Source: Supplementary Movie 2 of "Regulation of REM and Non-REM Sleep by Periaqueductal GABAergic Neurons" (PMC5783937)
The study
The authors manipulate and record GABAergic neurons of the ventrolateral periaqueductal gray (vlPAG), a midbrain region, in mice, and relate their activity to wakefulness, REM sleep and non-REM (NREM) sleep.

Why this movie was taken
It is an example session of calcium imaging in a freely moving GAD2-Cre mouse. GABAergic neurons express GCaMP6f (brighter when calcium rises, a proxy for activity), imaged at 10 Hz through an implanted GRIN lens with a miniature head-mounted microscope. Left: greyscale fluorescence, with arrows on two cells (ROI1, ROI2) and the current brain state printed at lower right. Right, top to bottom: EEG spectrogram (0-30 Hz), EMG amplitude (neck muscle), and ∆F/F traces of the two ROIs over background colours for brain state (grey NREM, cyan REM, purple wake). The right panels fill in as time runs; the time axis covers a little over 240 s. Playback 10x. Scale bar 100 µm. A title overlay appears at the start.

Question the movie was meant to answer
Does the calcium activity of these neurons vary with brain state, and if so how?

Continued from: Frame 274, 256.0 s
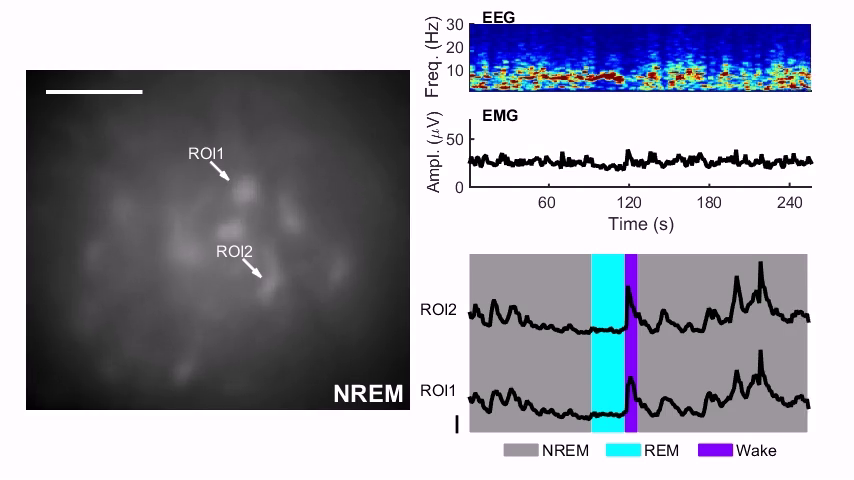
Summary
GABAergic neurons of the vlPAG are inhibitory cells; REM-inhibiting ones are thought to restrain REM-generating circuits in the pons (PMC4448509). GCaMP6f reports their spiking indirectly. On the recording clock, two neurons fluctuated together in early NREM, then sank from about 35 s as 6-10 Hz EEG power strengthened. They were at their floor when REM began at about 91 s and stayed almost flat for 25 s, while theta sharpened and muscle tone fell. On waking at about 117 s, muscle tone jumped and both cells surged, mostly after the transition, then declined as NREM resumed at about 126 s. Activity returned in NREM near 147 s, fell close to the REM floor by 160-175 s without REM following, and then built to the largest peaks, near 200 and 218-219 s. It had subsided by 256 s. The glow across the field followed the same course, so part of every swing is shared, but the main rises remain when each cell is compared with its surroundings; the sharp spike at 218-219 s is mostly the shared part. Quieting therefore accompanied REM but was not sufficient to start it.

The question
The movie answers partly. Calcium activity in both neurons varies with brain state: it is low and flat throughout REM, at a floor already reached in the last seconds of NREM, rises sharply at waking and ranges widely in NREM. The 84.4 s frame shows the pre-REM decline, 127.5 s the quiet REM episode, 128.5 s the waking surge, and 221.3 and 256.0 s the strong and then subsiding NREM activity. State alone does not set the level, since NREM contains both near-floor values and the highest peaks. Two traced cells, one REM episode and one wake bout of about 9 s cannot establish the population pattern, steady waking activity or cause.

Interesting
First, calcium falls tens of seconds before scored REM, yet a later trough leads nowhere. Quieting may permit REM without triggering it. I am moderately sure of the decline: in the paper's companion movie, an identified vlPAG GABAergic unit almost stops spiking about 40 s before REM, stays nearly silent through it and leaps to over 20 spikes per second at waking. I am unsure of its role. Many transitions could be aligned, and the cells silenced optogenetically at different times in NREM.

Second, within NREM the two cells alternate with the 6-10 Hz EEG rhythm: calcium is low while this power is strong and high when it is weak (correlation about -0.6 to -0.7, surroundings subtracted). In other mice, midbrain and pontine REM-off neurons wax and wane on a scale of about a minute against EEG sigma power, and that modulation weakens as REM pressure builds (PMC13270127). These cells may belong to that slow rhythm, though the band here is lower and one session is short. Longer NREM recordings with calcium aligned to theta and sigma power would test it. A link to microarousals is weaker, since muscle tone rises equally often without a calcium peak.

Third, the two cells are closely synchronised, even after their surroundings are subtracted, although ROI1 peaks after ROI2 at waking, and the lowest cell and the one between them hardly exceed the glow. Shared input to a subset of neurons could explain this. The glow may itself be informative: in striatal cholinergic cells, one-photon neuropil signal reflects the collective spiking of the network (PMC6338468). Movement or blood flow could contribute, so confidence is moderate at best. Soma-targeted imaging of many cells with a calcium-independent reference signal, combined with input mapping, could separate these.

